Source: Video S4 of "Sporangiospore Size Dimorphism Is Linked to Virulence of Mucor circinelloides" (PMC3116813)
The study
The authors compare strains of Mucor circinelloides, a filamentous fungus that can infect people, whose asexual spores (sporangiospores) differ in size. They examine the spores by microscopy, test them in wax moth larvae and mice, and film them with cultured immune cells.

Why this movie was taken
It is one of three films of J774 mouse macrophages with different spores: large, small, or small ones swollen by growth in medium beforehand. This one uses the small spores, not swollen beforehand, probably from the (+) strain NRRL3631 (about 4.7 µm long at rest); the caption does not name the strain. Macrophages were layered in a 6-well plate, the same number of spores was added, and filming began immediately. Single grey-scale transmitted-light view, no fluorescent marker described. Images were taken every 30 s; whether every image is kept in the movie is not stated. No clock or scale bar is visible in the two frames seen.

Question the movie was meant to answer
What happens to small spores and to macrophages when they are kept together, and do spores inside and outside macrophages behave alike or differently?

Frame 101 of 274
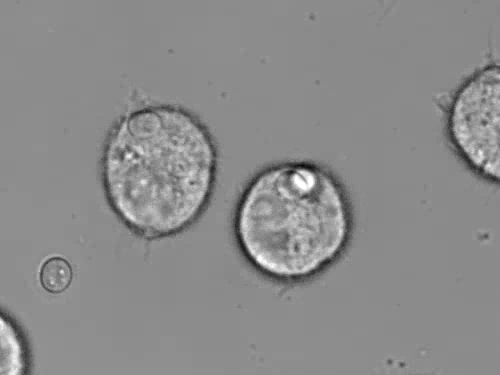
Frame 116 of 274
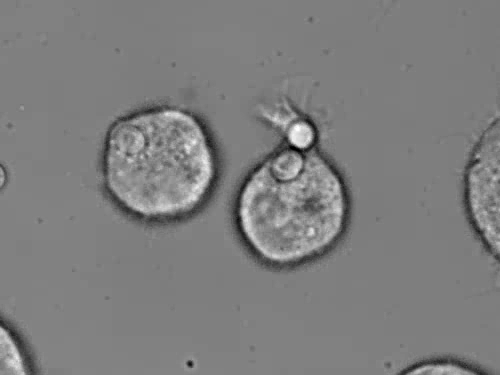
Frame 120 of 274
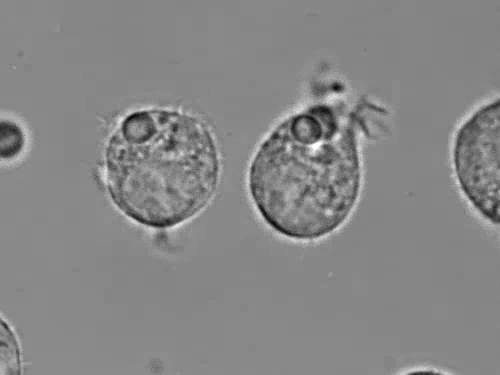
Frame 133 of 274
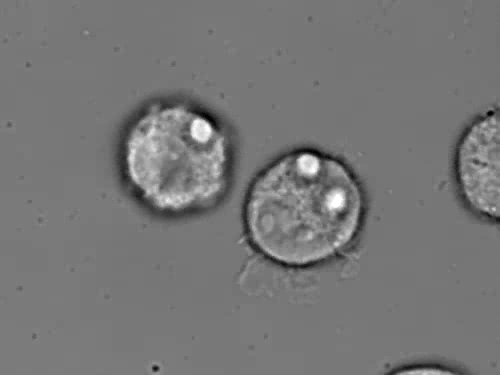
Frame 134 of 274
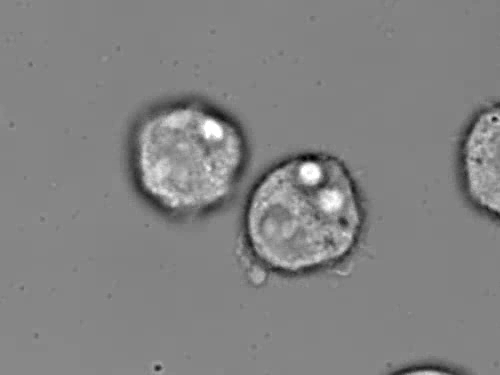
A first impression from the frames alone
A loaded macrophage carries one spore out in a narrow-necked protrusion, then draws it back. The macrophage moves one spore beyond its rounded body while the second lies at the neck, in line behind it. Ruffled membrane crowns the outer spore. By frame 120 both spores overlap at the cell edge again, about 2 min later if every 30 s image was kept. Aborted non-lytic expulsion, cargo dragged by a new actin-driven front, or a never fully sealed cup pulled in again could all produce this. Other work shows that macrophages can release live fungi without dying, and that actin around the phagosome can oppose release. The background mentions no outward excursion and return. The frames show the movement; sealing of the phagosome is inferred.

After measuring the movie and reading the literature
Swallowed fungal spores ride briefly into cell protrusions
In three episodes in two immune cells, swallowed fungal spores moved out beyond the cell's rounded body within a ruffling arm and came back without being released, which looks more like crawling with cargo near the front than a failed attempt to spit the spore out, although no marker was used to test this.

First what is missing: no membrane, actin or wall-access marker exists in these films, so cause and phagosome sealing are untested.

The movement itself is seen. A macrophage that had held two Mucor spores since about frame 30 forms ruffles and filopodia at the pole where both lie at frames 112-114. The outer spore then passes the outline and at 116-118 stands beyond the rounded body, with the second spore at the neck and ruffled membrane around the front. From a circle fitted to the body, its centre goes from 14 px inside at 112 to 21, 48 and 28 px outside at 116-118, and is back at the outline at 123-124. Six earlier frames of this cell give 16 px inside to 3 px outside. The spore is about 29 px wide. Stage drift or dropped frames cannot produce a shift against the spore's own cell, although the pear shape inflates some values.

Three episodes were found in two cells of two movies. The same cell repeats the act at 205-210, when a lamella spreads and the spores lie up to 26 px outside. In Video S5 a pre-swollen spore moves into a ruffled neck at 44-49 and is then surrounded by a rounded cell; this was judged by eye, and that spore was only recently taken up. None of the three ended in release. Video S3 was only sampled.

My reading, at about 75%, is that a spore near the edge is carried into a protrusion made there. Ruffles clearly come first in two of three episodes, and the body moves with the spores in both measured ones. Against a simple rule, protrusions near the spores at 76 and 188 went with no noticed excursion. The neighbour's centre shifted about 29 px too, so the share of true body advance at 112-120 is uncertain. Aborted expulsion or an open cup are not excluded; the long stay inside without swelling and the absence of release speak against them.

The authors report engulfment and dormancy only, and Figure 3 does not show this event. The nearest paper opened couples macrophage membrane extension and retraction to whole-cell movement on microneedles; reported expulsion of Cryptococcus and Candida ends with the fungus outside. What remains new is a small description in Mucor-loaded J774 cells. An impermeant wall dye with a membrane marker, in live and killed spores, would settle it.

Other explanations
Aborted non-lytic expulsion (about 8%): would give exit and return. 0 of 3 episodes released a spore, and the outer spore keeps a ruffled crown; but membrane continuity is untested, so it is not excluded. In the described Cryptococcus case the yeast moved and left within 2 min without an actin increase. 
Cup never sealed, late uptake, or surface-attached spore (about 10%, more for the S5 episode): for frames 116-120, about 80 frames inside the rounded outline and no swelling like outside spores argue against it, but sealing is untested. 
Reaching for a new target: compatible with the best reading; outside spores are near in S5, none is in view ahead of the front at 112-120. 
Projection or focus (about 5%): focus does change, and overlapping positions at 112 and 119 are uncertain in depth, but at 117-118 the outer spore lies clear of the body in plan view. 
Stage shift or repeated frames (about 2%): cannot move a spore relative to its own cell; no near-duplicates.

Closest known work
Nearest: PMC13117700 (passages opened). Same: macrophage membrane extension moves the cell centre the same way, and the extension may retract. Differs: the target is an outside microneedle, not cargo already inside. 
PMC2920849 (passages opened): Cryptococcus expelled by phagosome-plasma membrane fusion, with actin flashes inversely related to expulsion; there the yeast leaves, and no return was seen in what was read. 
PMC3430864 (opened in full): Candida expelled from J774.1 without lysis; release, no return of an expelled cell. 
PMC1988836 (passages) and PMC6746390 (passages): transfer to another cell; no recipient here. 
PMC10849972 (passages): spores in macrophages, nothing on expulsion in what was read. 
PMC5900056 (term search only): no match. 
Left as new: only the description of out-and-back rides by engulfed Mucor spores, in 3 episodes.

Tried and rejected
Automatic Hough circles for spores: too many false hits, so centres were read by eye. Texture segmentation of the body: merged with the neighbour, replaced by circle fits. Phase correlation of whole frames and of blank background for drift: inconsistent or weak. A dark debris spot as stage reference: lost at 117. Not done: a complete count of excursions per protrusion over all frames and cells, and a frame-by-frame search of Video S3.

